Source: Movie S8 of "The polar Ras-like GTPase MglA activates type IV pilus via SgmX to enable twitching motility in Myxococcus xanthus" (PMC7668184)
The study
The authors fluorescently label the major pilin, PilA, in living cells of this rod-shaped soil bacterium. They compare strains with different mutations to ask how type IV pili, thin filaments that extend and retract to pull the cell along, are controlled at the cell poles.

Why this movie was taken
It shows a cell of strain RM391, in which the gene sgmX is deleted (ΔsgmX), to test whether this gene has a role in pilus activity. The cell carries an added copy of pilA encoding a cysteine variant (PilA D71C), expressed from the pilA promoter. Alexa Fluor 488 dye, added from outside and then washed away, labels this cysteine, so the signal (shown in white on grey) reports labelled pilin. Cells are on carboxymethylcellulose-coated glass in a microfluidic chamber. Single panel, TIRF microscopy, one image every 2 s for about 2 min (printed clock 0 to 118 s). Scale bar 2 µm.

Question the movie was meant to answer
In a cell without sgmX, how is labelled pilin distributed, are any filaments visible, and does anything change over time?

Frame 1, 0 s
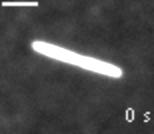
The cell is a *Myxococcus xanthus* rod about 5 µm long, built to pull itself over surfaces with type IV pili. In wild-type cells, as known from other work, pilus machines sit at both poles, but normally only the leading pole makes pili. There the ATPase PilB drives assembly of PilA from the inner membrane into a filament that exits through the outer-membrane secretin PilQ. The tip adheres, then PilT powers retraction, hauling the cell forward and returning pilin to the membrane for reuse. The small GTPase MglA marks the leading pole. Deleting sgmX asks whether its product is needed for this polar activity; a loss would leave pilin present but few or no filaments.

At 0 s the cell holds abundant labelled PilA D71C along its whole length, so a pilin pool exists without SgmX. Neither pole shows a resolvable filament, only a soft halo that is probably glare from the body. The body is saturated on this display, so polar enrichment or very short pili could be hidden. The dye probably reached membrane pilin across the outer envelope, though earlier pilus retraction could also have brought labelled subunits in. One frame cannot separate an inactive machine from a pause between extensions.

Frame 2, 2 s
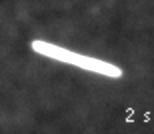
The ΔsgmX cell did not visibly change over these 2 s: neither pole put out a resolvable PilA filament, and both poles stayed in place, so nothing pulled the cell along. In other work, type IV pili extend and retract at speeds up to about a micrometre per second, so a pilus growing that fast could have become visible within this interval. Its absence leans slightly toward idle machines, but a pause between extensions is still possible, and a short stub would be lost in the saturated glare at the pole. Labelled pilin still fills the cell's length, so a lack of pilin is an unlikely explanation for the missing filaments.

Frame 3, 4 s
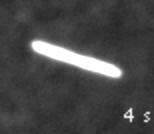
The ΔsgmX cell did not visibly change between 2 and 4 s: no labelled PilA filament emerged from either pole, and the body neither advanced nor pivoted, as it might if an attached pilus were retracting. The faint differences around the poles are no larger than the background flicker, so they do not count as an extension. Three consecutive images without a filament make steady, rapid pilus cycling less likely, but 4 s is still short enough to fall within a pause.

The cell's stillness is weaker evidence than the bare poles. A wild-type cell can also sit still while its pili extend without gripping the surface, and *M. xanthus* has a separate gliding machinery, known from other work, that can move cells without pili. The stable body does mean that a filament at either pole would be easy to follow in later frames.

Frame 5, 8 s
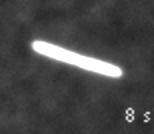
The ΔsgmX cell still shows no pilus activity: between 4 and 8 s neither pole put out a resolvable PilA filament, and the rod kept its position and orientation apart from a shift too small to count as a pull. With images every 2 s, a pilus growing and retracting at about 1 µm/s could escape notice only if it stayed within roughly a micrometre of the pole. Longer pili would probably have been caught in at least one image, unless they pointed up out of the thin layer that TIRF illuminates.

The bare surroundings also show no detached filaments on the glass, so nothing here suggests that pili were made and then broken off. Labelled pilin still fills the body, which fits a block in assembling or activating the pilus machine better than a shortage of subunits. Eight seconds in one cell, though, still cannot exclude a long pause.

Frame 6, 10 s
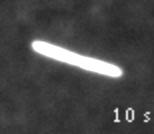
The ΔsgmX cell did not visibly change between 8 and 10 s: no resolvable PilA filament left either pole, and the rod neither advanced nor swung as it would under a retracting pilus. The tiny differences along its outline are no larger than flicker between images.

The earlier preference for a block in assembly or activation needs a caveat: bare poles with plenty of labelled pilin in the body could also mean that PilT retracts each pilus before it grows long enough to clear the polar glare. This movie cannot separate failed extension from such premature retraction; deleting pilT in the same background would, because pili should then accumulate if extension still works. A longer run of bare poles would strengthen the case that SgmX is needed for visible pili, but would leave that choice open.

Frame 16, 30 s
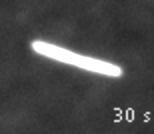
The ΔsgmX cell still makes no visible pili half a minute into the movie. Neither pole carries a resolvable PilA filament, including in successive images from 20 to 30 s, and the rod keeps its place and orientation with no lasting pull toward either end. A faint haze beside one flank is broad and does not trace back to a pole, so it is probably out-of-focus or background signal rather than a pilus.

The longer quiet spell makes a brief pause between extensions less likely. A simple polarity error is also a poor explanation: if the cell had merely swapped its leading pole, pili should appear at the other end, yet both ends stay bare. This favours a missing activating step at both poles, though premature retraction remains possible. The body is still saturated with labelled pilin, so bleaching has not removed most of the label, but the saturation would conceal a moderate loss.

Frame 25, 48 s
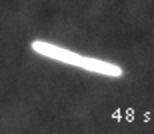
The ΔsgmX cell remains without visible pili at 48 s. Neither pole shows a resolvable PilA filament here or in successive images from 38 s onward, and both poles hold their positions, so no retracting pilus is hauling the body. At about 1 µm/s, a pilus several micrometres long would need only seconds to extend and retract, so the time watched so far could have held several cycles. This further favours machines that are not activated, without excluding very short pili in the polar glare.

Retracting pili are also an unlikely source of the body label, as considered at the start: in the study's companion movie, a cell lacking the extension motor PilB is labelled along its whole length too, so dye can probably reach membrane pilin directly.

The rod carries a slight waist, about 0.1 µm narrower than its flanks, that has stayed at midcell since 0 s. Its depth wavers between images, but the waist itself lasts. It could be an early division site, which would hardly deepen in under a minute in a bacterium that doubles in about 5.5 h (PMC3778016), or a slight bend or uneven contact with the glass. The cell is short, whereas dividing cells are usually long, so division is the weaker reading.

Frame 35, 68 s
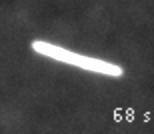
The ΔsgmX cell is still making no visible pili past the one-minute mark. Neither pole carries a resolvable PilA filament at 68 s or in the successive images from 58 s onward, and the rod keeps its length, place and orientation, so no pilus is pulling it. The midcell waist looks sharper at 60 s and softer by 68 s but does not disappear or deepen lastingly, so an early division site is neither supported nor ruled out.

From other work, SgmX is a tetratricopeptide-repeat protein that binds active MglA and is needed for the extension motor PilB to gather at the pole (PMC7519303), so it could carry the "this is the leading pole" signal to the pilus machine. Losing that link would plausibly leave both poles nearly idle despite ample pilin, as seen here, though this movie shows neither MglA, PilB nor the machines. *M. xanthus* typically reverses only every several minutes, so a minute says little about reversals. Nor does one bare cell prove the defect: by electron microscopy about 17% of wild-type cells also had no pili, against every ΔsgmX cell examined (PMC7519303).

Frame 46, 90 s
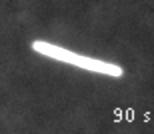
The ΔsgmX cell is still making no visible pili at 90 s: neither pole carries a resolvable PilA filament here or in the successive images from 80 s onward, and the rod stays in place with no sustained pull. The labelled body has begun a slow, steady decline: its brightest core shrinks by about 5% between 68 and 90 s and the outline narrows slightly, while the cell's length holds. This is probably dye bleaching under repeated illumination, or a slight focus drift, because no filament or released material accounts for a loss of pilin; companion cells that have SgmX also dim as they are imaged.

Because free dye was washed away, a new pilus would be visible only if it drew on pilin labelled earlier. The cell still holds a large labelled pool, so unlabelled, invisible pili are an unlikely explanation. Poles that are not activated without SgmX remain the simplest reading, although the claim needs many cells compared with wild type.

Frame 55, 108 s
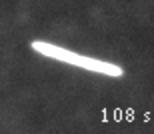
The ΔsgmX cell is still making no visible pili at 108 s: neither pole carries a resolvable PilA filament here or in the successive images from 98 s onward, and the rod keeps its place and orientation, so nothing pulls it lastingly. One pole looks more tapered at 108 s, but it was rounded 2 s earlier and its tip has barely moved, so this does not count as a pilus stub emerging.

One alternative has not yet been considered. PilB and PilT both run on ATP, so a cell drained of energy or damaged by labelling would also have bare poles, and this motionless cell gives no independent sign that it is active. The study's companion movies of labelled cells that have SgmX argue against a general labelling problem: those cells extend bright pili several micrometres long and move, so the cysteine variant enters pili and the dye does not stop the machine. They cannot vouch for the health of this particular cell. Inactive or barely active poles without SgmX remain the best reading, with premature retraction still unresolved.

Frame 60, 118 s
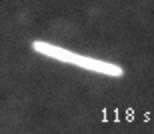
The ΔsgmX cell ends the movie without a visible pilus: neither pole carries a resolvable PilA filament at 118 s or in the successive images from 110 s onward, and both poles hold their positions, so there is no sign of a retracting pilus hauling the body. The waist stays at midcell; it looks deepest at 116 s, but it has not deepened lastingly since the start, so the cell is not visibly dividing.

Both polar caps now lie a little below the display ceiling, continuing the body's gradual dimming, and neither carries the concentrated pilin spot that a companion cell with SgmX shows at one pole. That gives no support for a strong polar pilin store here, although light also falls off at any rounded end and most of the body is still saturated.

Across the two minutes, this cell keeps labelled pilin along its length yet shows no filament. That fits SgmX acting after pilin production, probably by helping MglA promote pilus extension at the leading pole. One cell cannot establish that role, and very short or rapidly retracted pili remain possible.

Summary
*Myxococcus xanthus* twitches by building type IV pili at its leading pole. PilB drives PilA out of the inner membrane into a filament, and PilT pulls it back, as known from other work. SgmX, also from other work, binds active MglA, the GTPase that marks the leading pole, and is needed for PilB to gather at the pole (PMC7519303), so it could tell the pilus machine where and when to start.

This ΔsgmX cell, about 5.4 µm long, holds abundant labelled PilA along its whole body from 0 to 118 s. Neither pole shows a resolvable filament in any of the 60 images. Both poles stay within about 0.1 µm of their starting places, so no pilus hauls the cell. A subunit pool without visible pili fits weak activation of extension after pilin production. Rapid retraction may contribute: in other work, ΔsgmX cells had no detectable pili, but removing PilT as well restored some, fewer than in cells lacking PilT alone, so SgmX is important but not essential for extension (PMC7519303).

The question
Largely answered for this cell. Labelled pilin lies along the whole rod, but the saturated display hides fine membrane pattern and modest polar enrichment. No filament is visible at either pole at any time, whereas companion movies of labelled cells that have SgmX show long pili under the same 2 s sampling. Faint filaments, or stubs within about 0.35 µm of the body, could still be missed. One thing does change: the body dims slowly, its brightest core shrinking by about a fifth and the outline narrowing slightly after about 60 s, probably through bleaching or slight focus drift rather than pilin loss. One cell cannot prove that SgmX is needed for pili.

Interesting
First, the body carries strong label although no pili are visible. Direct dye entry to membrane PilA is the likely route, with moderate confidence, because a companion cell lacking PilB is labelled along its body as well. A strain without the cysteine would exclude nonspecific binding.

Second, the cell neither advances nor pivots for two minutes. Something other than visible pili may hold it to the coated glass, and its gliding machinery also seems idle, although ΔsgmX cells can glide on firm agar (PMC7519303). Confidence is high that it stays put, low about why. Weak flow, longer tracking and gliding mutants would test this.

Third, a shallow waist, about 0.1 µm narrower than the flanks, stays at midcell throughout and does not deepen lastingly. It may be an early division site, or a bend or uneven contact with the glass. Confidence that it persists is high; confidence in division is low, because the cell is short beside the usual 8 µm (PMC7993993). A membrane dye and an hour of imaging would decide.

Fourth, both polar caps dim gradually and neither shows a bright pilin spot, whereas a companion cell with SgmX carries one at one pole and moves it to the other. This hints that polar pilin gathering is weak without SgmX. Confidence is low, because the displays are scaled differently and rounded ends look dimmer. Unsaturated imaging beside a uniform membrane dye would tell.

